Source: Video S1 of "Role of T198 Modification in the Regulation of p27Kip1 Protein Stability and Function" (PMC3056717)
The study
The authors study p27, an inhibitor of cyclin/CDK complexes that has also been linked to cell motility. They compare the normal (wild-type) protein with versions altered in the C-terminal tail, especially at the last amino acid, threonine 198, and test protein stability, proliferation and motility in human cancer cell lines and mouse fibroblasts.

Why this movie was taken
It shows the wild-type protein in living cells. U87MG human malignant glioma cells were transfected with EGFP-tagged wild-type p27 and plated on fibronectin-coated glass-bottom dishes. Green is EGFP-p27; the grey background appears to be a transmitted-light image, in which cells without green can also be seen. Single panel, no printed clock or scale bar. The methods give a 63x glycerin objective and one image every 2 min for 2 h, but the file has about 203 distinct frames, so the real frame interval is uncertain.

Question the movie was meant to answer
How do the shape and position of a cell expressing wild-type p27 behave over time on fibronectin, and where in the cell is the green signal found?

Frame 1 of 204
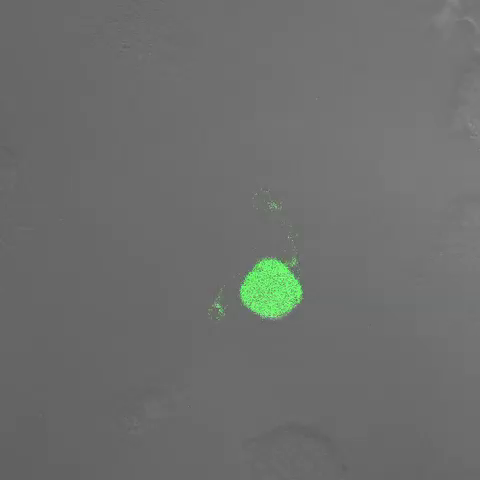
The U87MG glioma cell at the centre is expressing EGFP-tagged wild-type p27 and has been plated on fibronectin, which its integrins bind. On this matrix a cell normally spreads by pushing out actin-driven protrusions, anchors them through adhesions, and pulls its body along by actomyosin contraction. p27 is best known for binding and inhibiting cyclin/CDK complexes in the nucleus. In other work, its cytoplasmic pool has been linked to motility through RhoA signalling and, by binding stathmin, to microtubule dynamics, with either more or less migration depending on the cell type [PMC6442415]. The movie asks where the wild-type protein sits and whether a cell carrying it changes shape and moves.

At the start, EGFP-p27 is concentrated in one compact, smooth-edged body, evenly bright right across. It could be a rounded cell body with the nucleus inside it, or mostly the nucleus itself, as expected for wild-type p27; the signal is near saturation and the transmitted image shows no clear cell outline, so this frame cannot decide. Much weaker EGFP-p27 marks a thin, curved extension ending in a broader tip, and a separate patch on the other side, probably a second process joined by cytoplasm too thin to detect. The cell therefore seems to be attached with at least two protrusions. Neighbouring cells without signal are faintly visible; a single frame cannot show movement.

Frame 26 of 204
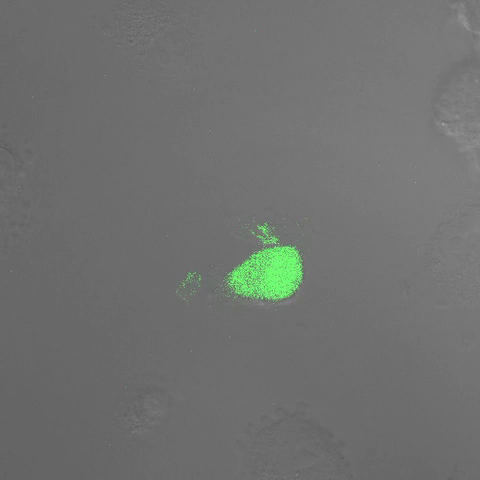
The cell is polarising its shape while its margin stays very active, but it has barely travelled. The rounded body draws out into a teardrop, tapering toward the side where protrusions keep reappearing, and ends displaced by only about a quarter of its width. The long initial extension fades from detection by about frame 13. Ribbons and hollow loops carrying weak EGFP-p27 then form and disappear at the tapered end and along the flank where that extension lay. These are probably actin-driven ruffles: folded membrane holds enough cytoplasm to detect, while the thin lamella between does not. Blebs are possible, though soluble EGFP-p27 would usually fill them.

The compact signal is now better read as most of the cell body than as the nucleus alone, since it changes shape freely and a transmitted-light edge hugs part of its border. Within it, EGFP-p27 has become denser in an oval at the rounded end, probably the nucleus, and weaker in the taper, probably cytoplasm, although thickness could contribute.

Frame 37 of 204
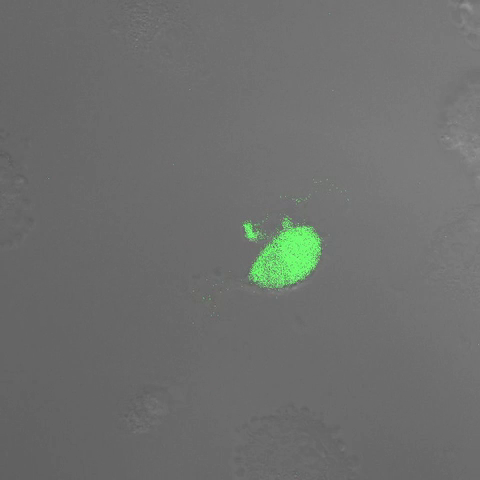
The cell is starting to translocate, with its blunt, nucleus-containing end leading. The body shifts by roughly a third of its length and its long axis swings toward the flank that ruffles most, while a nearby unlabelled cell stays put, which argues against stage drift. The tapered tip is drawn along too, so this is movement of the body and not just elongation.

Protrusion shifts the same way. The patch beyond the taper fades by about frame 31, with only a brief loop there later. Ruffles on the flank multiply, new ones appear beside the blunt end, and a faint arc of EGFP-p27 now lies well ahead of it, probably the edge of a thin lamella. Actin assembly there, with actomyosin contraction behind, could be pulling the body forward.

The taper, which I treated earlier as the protrusive side, now looks more like a rear. EGFP-p27 remains denser in the probable nucleus, with no visible redistribution accompanying the movement.

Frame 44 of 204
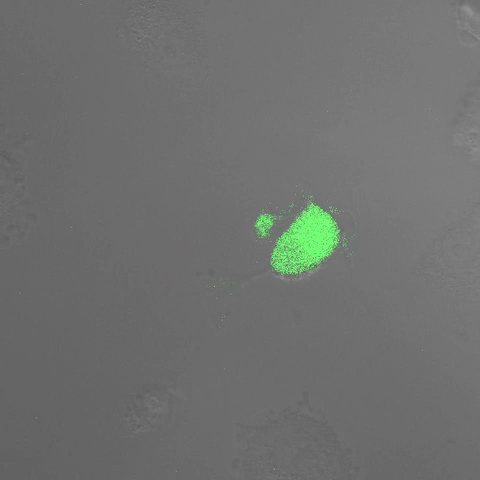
The cell keeps translocating in the same direction, with its nucleus-containing end leading, and now shows a trailing tail. Its body moves about another third of its length while the nearby unlabelled cell stays put. The faint arc ahead breaks into ruffles that fall back toward the cell by frame 38, then hold nearly still as the body advances to them. By frame 44 they have merged into a pointed front. This fits ruffles folding back from a thin lamella as actomyosin pulls the body into it. Fainter EGFP-p27 edges then appear on the other side of the blunt end, so protrusion is broadening there.

The flank ruffle becomes a ring and then a compact patch, possibly a circular ruffle closing, though internalisation cannot be seen.

Behind, a thin strand runs back from the taper, supporting its reading as a rear, probably still adhered. A weak loop near it shrinks and nearly vanishes. EGFP-p27 remains densest in the probable nucleus.

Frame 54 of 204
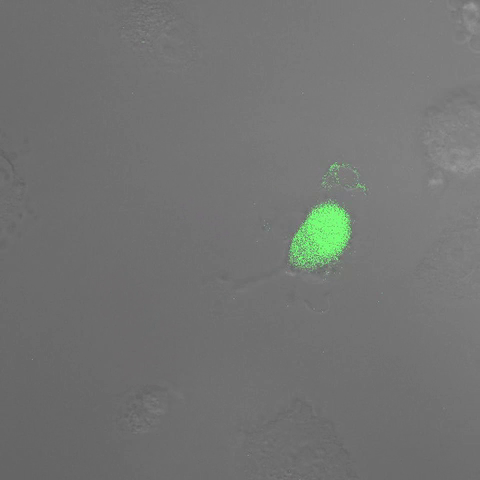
The cell pauses, then starts forward again as it replaces one front with another. Its body barely moves while EGFP-p27-marked arcs spread around the blunt end. By frame 49 they have gathered into clumps against the body, and by frame 51 these are gone, consistent with ruffles folding back and being resorbed. A fainter strand and arc then reach farther ahead, becoming a ring by frame 54 with a gap of undetected cytoplasm behind it. This is probably a thin new lamella with a ruffling, perhaps circular, edge. The body meanwhile advances about a fifth of its length and its long axis turns toward this protrusion.

The flank patch reopens, fragments and fades, which weakens my earlier idea that a circular ruffle was closing there. Protrusion is now concentrated ahead, though faint edges also appear beside the rear. The trailing strand is longer and clearer, as expected if its far end remains adhered. EGFP-p27 still appears densest in the probable nucleus, with no clear redistribution.

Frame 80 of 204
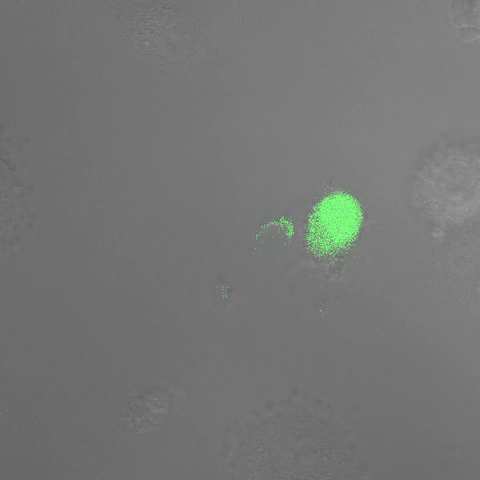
The cell has lost its front and slowed, moving its protrusive activity around its margin instead of building on one lamella. The ring of EGFP-p27 ahead shrinks to a small clump by frame 63 and is gone by frame 67, so that lamella probably never anchored firmly enough to pull the body far. Meanwhile an edge sweeps from the cell's side around the taper by frame 61, gathers into a patch and fades by frame 65. A second set opens behind the taper, spreads into a wide arc by frame 71, gathers by frame 76 and has almost vanished by frame 80, when a new arc stands off the old ruffling flank. These cycles resemble the ruffle collapse seen earlier, and they show the "rear" can still protrude.

The body creeps only about a quarter of its length and becomes slightly rounder. The strand's far end stays in place with weak EGFP-p27, supporting persistent adhesion there. A rounded unlabelled neighbour has moved in toward the blunt end, narrowing the visible gap to about one body width by frame 70, so contact between margins too thin to see could also have helped to halt the advance; no contact is visible. Other cells hold position, so this is not stage drift. EGFP-p27 remains densest in the probable nucleus.

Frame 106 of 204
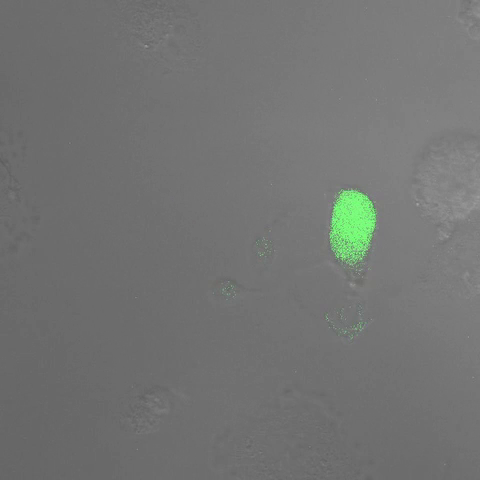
The cell is shifting its protrusive activity to its tapered side, and its forward movement has nearly stopped. Its blunt end makes no further headway; the body mainly slides sideways by about a quarter of its length, turns its long axis, and becomes longer and narrower. That shape fits tension between the nucleus-containing body and adhesions on the tapered side and flank, though force cannot be seen here.

Beyond the taper, EGFP-p27-marked edges open, gather into a patch against the body by frame 93 and fade by frame 97, another ruffle collapse. A thin strand follows at frame 102, then a broad arc well beyond the narrowed taper, probably the edge of a new lamella. This could begin a reversal of polarity, so "rear" looks like a temporary role.

On the flank, the arc gives way to an edge farther out, which becomes a small ring that stays outside the body and fades. It is probably a circular ruffle; uptake remains unproven. The strand's distant end holds its place, and EGFP-p27 remains densest in the probable nucleus.

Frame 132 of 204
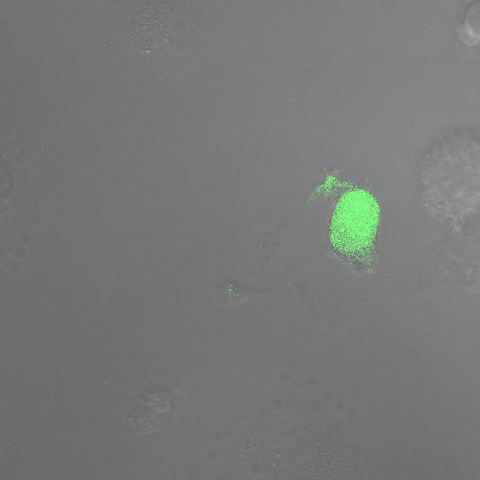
The cell stays in place while protrusion alternates between its two ends, so neither becomes a stable front. The arc beyond the taper loses nearly all its EGFP-p27 by frame 110, which weakens my suggestion of a polarity reversal. A faint curved outline remains in transmitted light between the taper and the strand, so a very thin lamella or membrane strand may persist there after the ruffle has gone. An EGFP-p27-marked loop opens beside the taper by frames 112–115, with a fainter arc farther out, and disperses after frame 119. By then an edge has appeared beside the blunt end; it thickens by frame 123, almost disappears by frame 128 while the taper side ruffles again, and returns by frame 130, touching the body at frame 132. The ends may be competing for actin-assembly signals or limited membrane, but independent ruffle cycles could look similar. In other work, U87 cells confined to narrow fibronectin strips oscillate as whole cells through actomyosin [PMC3972233]; here only the protrusions alternate.

The body becomes slightly shorter and rounder with almost no net displacement, consistent with tension along it easing. The flank patch flares briefly into one and then two compact spots at frames 120–121 before fading, a last local ruffle there. The distant strand end holds its place, probably still adhered. EGFP-p27 stays densest in the probable nucleus; weak signal now extends farther into the taper, which could simply reflect thicker cytoplasm there.

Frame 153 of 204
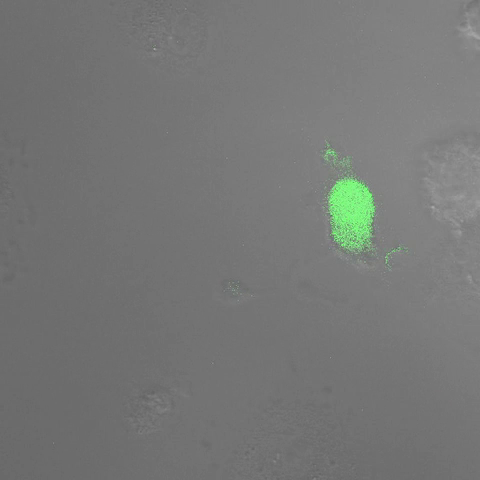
The cell is again favouring its blunt, nucleus-containing end, but this renewed front carries it only a little way. The edge touching that end opens into two EGFP-p27-marked loops by frame 135, then a larger ring directly ahead at frame 139. The ring folds down, reopens at frame 143 and by frame 146 has gathered into a patch standing off the body. This nearly fades by frame 149; another ring opens ahead at frame 151 and has shrunk to a small ruffle by frame 153. Hollow rings collapsing this way fit folded lamellar edges better than cytoplasm-filled blebs.

The body advances by about a seventh of its length and straightens, while the weak taper behind it shortens, as if contraction were drawing rear cytoplasm forward. Yet a fresh arc opens beyond that rear at frames 152–153, so it has not been silenced and polarity remains unsettled.

Small flank patches fade. The distant strand end holds its place and a thin line still runs from it to the body's rear corner, so the tether has survived. EGFP-p27 stays densest in the probable nucleus, without visible redistribution.

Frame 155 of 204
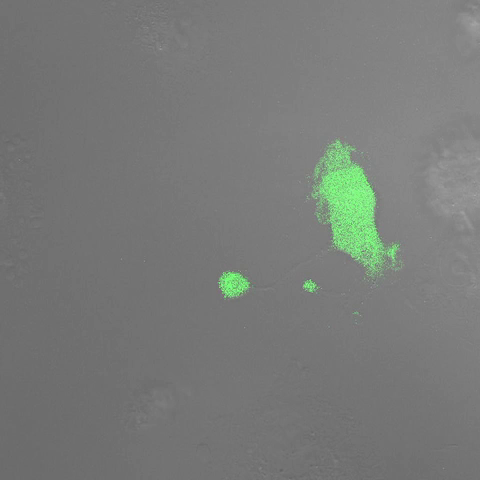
The cell probably has not changed as much as it seems: a blank frame separates this view from frame 153, so two recordings have been joined, with a pause of unknown length and a different focal plane, apparently closer to the glass. Unlabelled neighbours change texture across the join, and EGFP-p27 appears together around the front, along the flank, in the taper and at the distant strand end, too widely for one burst of protrusion. The neighbours have barely moved and a ruffle still lies beyond the taper where the last arc was, so the pause was probably short.

This view shows the cell's anchorage better. The body's EGFP-p27 outline is about 1.6 times larger, as expected nearer its spread base. EGFP-p27 now fills a lamella where isolated ruffles stood ahead of the blunt end, and the taper reaches the ruffle beyond it. The strand's far end is a cytoplasm-filled bulb, with a second, smaller one nearby. Fine fibres run from them toward the body, whose rear edge curves inward, as expected between adhered points under tension.

Some of the earlier gaps, loops and fading therefore probably reflected focus, and the nuclear–cytoplasmic contrast, now much weaker, depends on plane and thickness. Substantial EGFP-p27 is cytoplasmic; a change across this join cannot be read as redistribution.

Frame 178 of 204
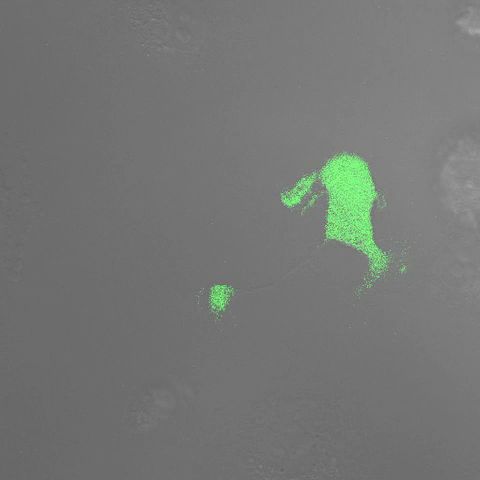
The cell is pulling itself in several directions, yet it makes a modest late advance toward its blunt end. The lamella ahead of its nucleus-containing end shrinks at first while the taper swells, by frame 170, into a broad, EGFP-p27-filled lobe. Ruffles then spread across the blunt end from about frame 169 and are gone by frame 177, leaving it smooth, while the lobe empties into a narrow neck and a ribbon sweeps out along the old flank. Because the lobe was filled and not just rimmed, cytoplasm probably flowed into it and back. As it empties, the blunt end and the rear corner both move forward by about a quarter of the body's width, so the body really shifts and does not just lengthen.

The distant bulb sharpens into a teardrop pointing along the strand and creeps slightly toward the body by frame 168, as expected under tension. From about frame 170 it puts out faint edges on its far side and then reverses, ending about two-thirds of its width farther out than at the start. I earlier called it a fixed anchor; it now looks more like a small, active protrusion of its own. The second bulb fades by frame 163, probably resorbed or detached, leaving one visible strand joining the body at its concave rear corner. EGFP-p27 remains strong in both body and cytoplasmic extensions.

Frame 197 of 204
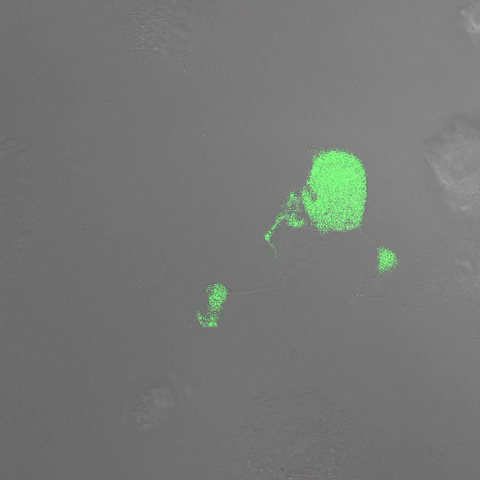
The cell is retracting its tapered process into a thin tether while its body contracts into a shorter, rounder shape. The neck loses EGFP-p27 from frame 178, apart from brief refilling of its far branch at frames 183 and 189, separates visibly from the body by frame 191, and leaves a compact, cytoplasm-filled bulb by frame 194. A faint line still seems to join the bulb to the body's rear corner, so it has probably not been severed. Cytoplasm probably drained back under actomyosin contraction while the tip stayed adhered. This resembles the older distant bulb and suggests how that one could have formed.

That older bulb repeatedly opens loops, first on its far side at frame 180, then on another side by frame 186, and again on its far side by frame 197, supporting local protrusive activity well away from the nucleus. The flank ribbon folds toward the body by frame 187; a fresh edge then appears farther out and gathers into strands. The body shifts toward that flank by about a quarter of its width, with its opposite edge following, and its rear edge draws up by about a third of its width, so retraction behind accompanies this sideways move. EGFP-p27 remains in body and processes alike, with no clear relocation.

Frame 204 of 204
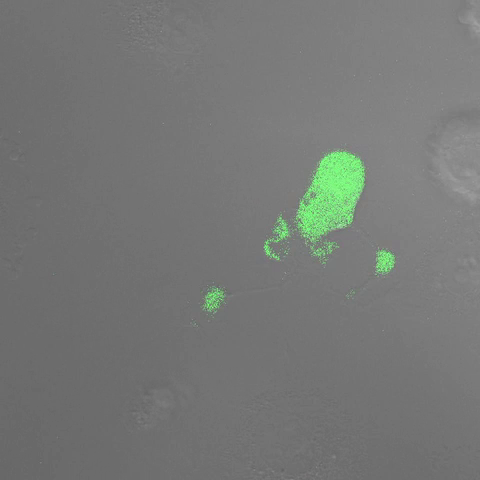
The cell ends the movie by pushing its body toward the side between its two tethered bulbs. Its blunt, nucleus-containing end stays put while the body lengthens, narrows and swings its axis, so this is mainly extension, not travel. Faint EGFP-p27-marked arcs open on that side at frame 199; by frames 200–201 a lobe fills with EGFP-p27, suggesting that cytoplasm follows the new protrusion. One ring ahead gathers into a patch by frame 203, the familiar ruffle collapse, while another is still partly open at frame 204.

Gaps where the flank ruffle meets the body become small EGFP-p27-poor spots inside its outline, possibly macropinosomes, though gaps bridged by folded membrane could look the same. The older bulb withdraws its far-side extension and is now about half its size at frame 155, as if slowly emptying. Both bulbs otherwise hold position with faint lines toward the body, supporting continued adhesion.

Overall, this cell travelled mostly early, then kept remodelling without a lasting front. EGFP-p27 occupies the body, probably including the nucleus, and cytoplasmic processes. One cell expressing wild-type p27 cannot show whether p27 causes this behaviour.

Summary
This glioma cell moves by coupling actin-driven protrusion, adhesion to fibronectin and, probably, actomyosin contraction. Its net displacement is roughly two body widths. Most of it comes by about frame 106, after the rounded body becomes a teardrop and advances with its blunt, probably nucleus-containing end leading (frames 26–54). EGFP-p27-marked ruffles open as arcs or rings, gather into patches and fade, but no protrusion becomes a lasting front.

From frame 80 to 153, activity moves between the blunt end, taper and flank while the body gains little ground. Frame 154 is blank: two recordings are joined there, and the second is focused differently, probably nearer the glass. It shows a filled lamella and tethered bulbs, so some earlier gaps and fading were focal. The taper then swells (170) and narrows (178) as the blunt end advances by about a quarter of the body's width, and leaves a second lasting bulb on a thin tether (194). By 204 the body is extending between the two bulbs.

Times are given as frames because the interval is uncertain. The paper's four other movies opened for comparison hold 54–61 frames, which fits one image every 2 min for 2 h; this one holds 153 and 50 frames either side of the join, and the pause between is unknown.

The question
Partly answered. The EGFP-p27 cell repeatedly changes shape, from rounded (frame 1) to teardrop (44), narrow (106), lobed (155–170), compact (197) and elongated between tethers (204). It translocates modestly, mostly early, while several unlabelled neighbours hold position, which argues against stage drift.

EGFP-p27 fills the cell body and is clearly present in cytoplasmic processes, especially in frames 155–204. A brighter oval of nearly constant size at the blunt end, clear from about frame 12 to 153, makes nuclear presence likely but does not prove it: there is no nuclear marker, the signal is near saturation, and thickness and focus affect brightness. No relocation accompanying movement can be established.

One cell cannot show that p27 alters motility. The movies of mutant p27 are useful for comparing shape, but they are not an EGFP-only control.

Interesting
First, the tethered bulbs hold cytoplasm, and the older one makes its own edges (170–197) before shrinking to about half its size. They may be adhered process tips that keep local actin machinery. Similar bulbs appear on U87MG cells in the paper's movies of T198V p27 and of T198E p27 with stathmin, so they are not special to wild-type p27. I am fairly confident of the activity, less of continuity with the body. Photobleaching a bulb and watching for recovery, with paxillin and microtubule markers, would test this.

Second, ruffles repeatedly collapse without a stable front. In other work, frequent ruffling goes with poorly adhering lamellipodia and inefficient migration [PMC11507850]; weak adhesion could explain this cell too. A rounded neighbour also comes within about one body width of the front as the advance slows (frames 54–80), so contact inhibition is possible, though no contact is seen. EGFP-p27-poor spots in the body by frame 204 could be macropinosomes. Confidence is moderate for the cycles and low for contact or uptake. A Rac biosensor, an F-actin marker, a membrane label and fluorescent dextran, imaged in z-stacks, would help.

Third, the probable nucleus travels near the leading end with little lamella detected ahead. A T198V cell with mainly nuclear signal in the paper's second movie also moves nucleus-first with a trailing process, and in confined U87 cells nucleus and cell move together by actomyosin [PMC3972233], so this may be usual for the line. A thin lamella missed by focus is the alternative. Confidence is low; nuclear, centrosome and membrane labels would decide.

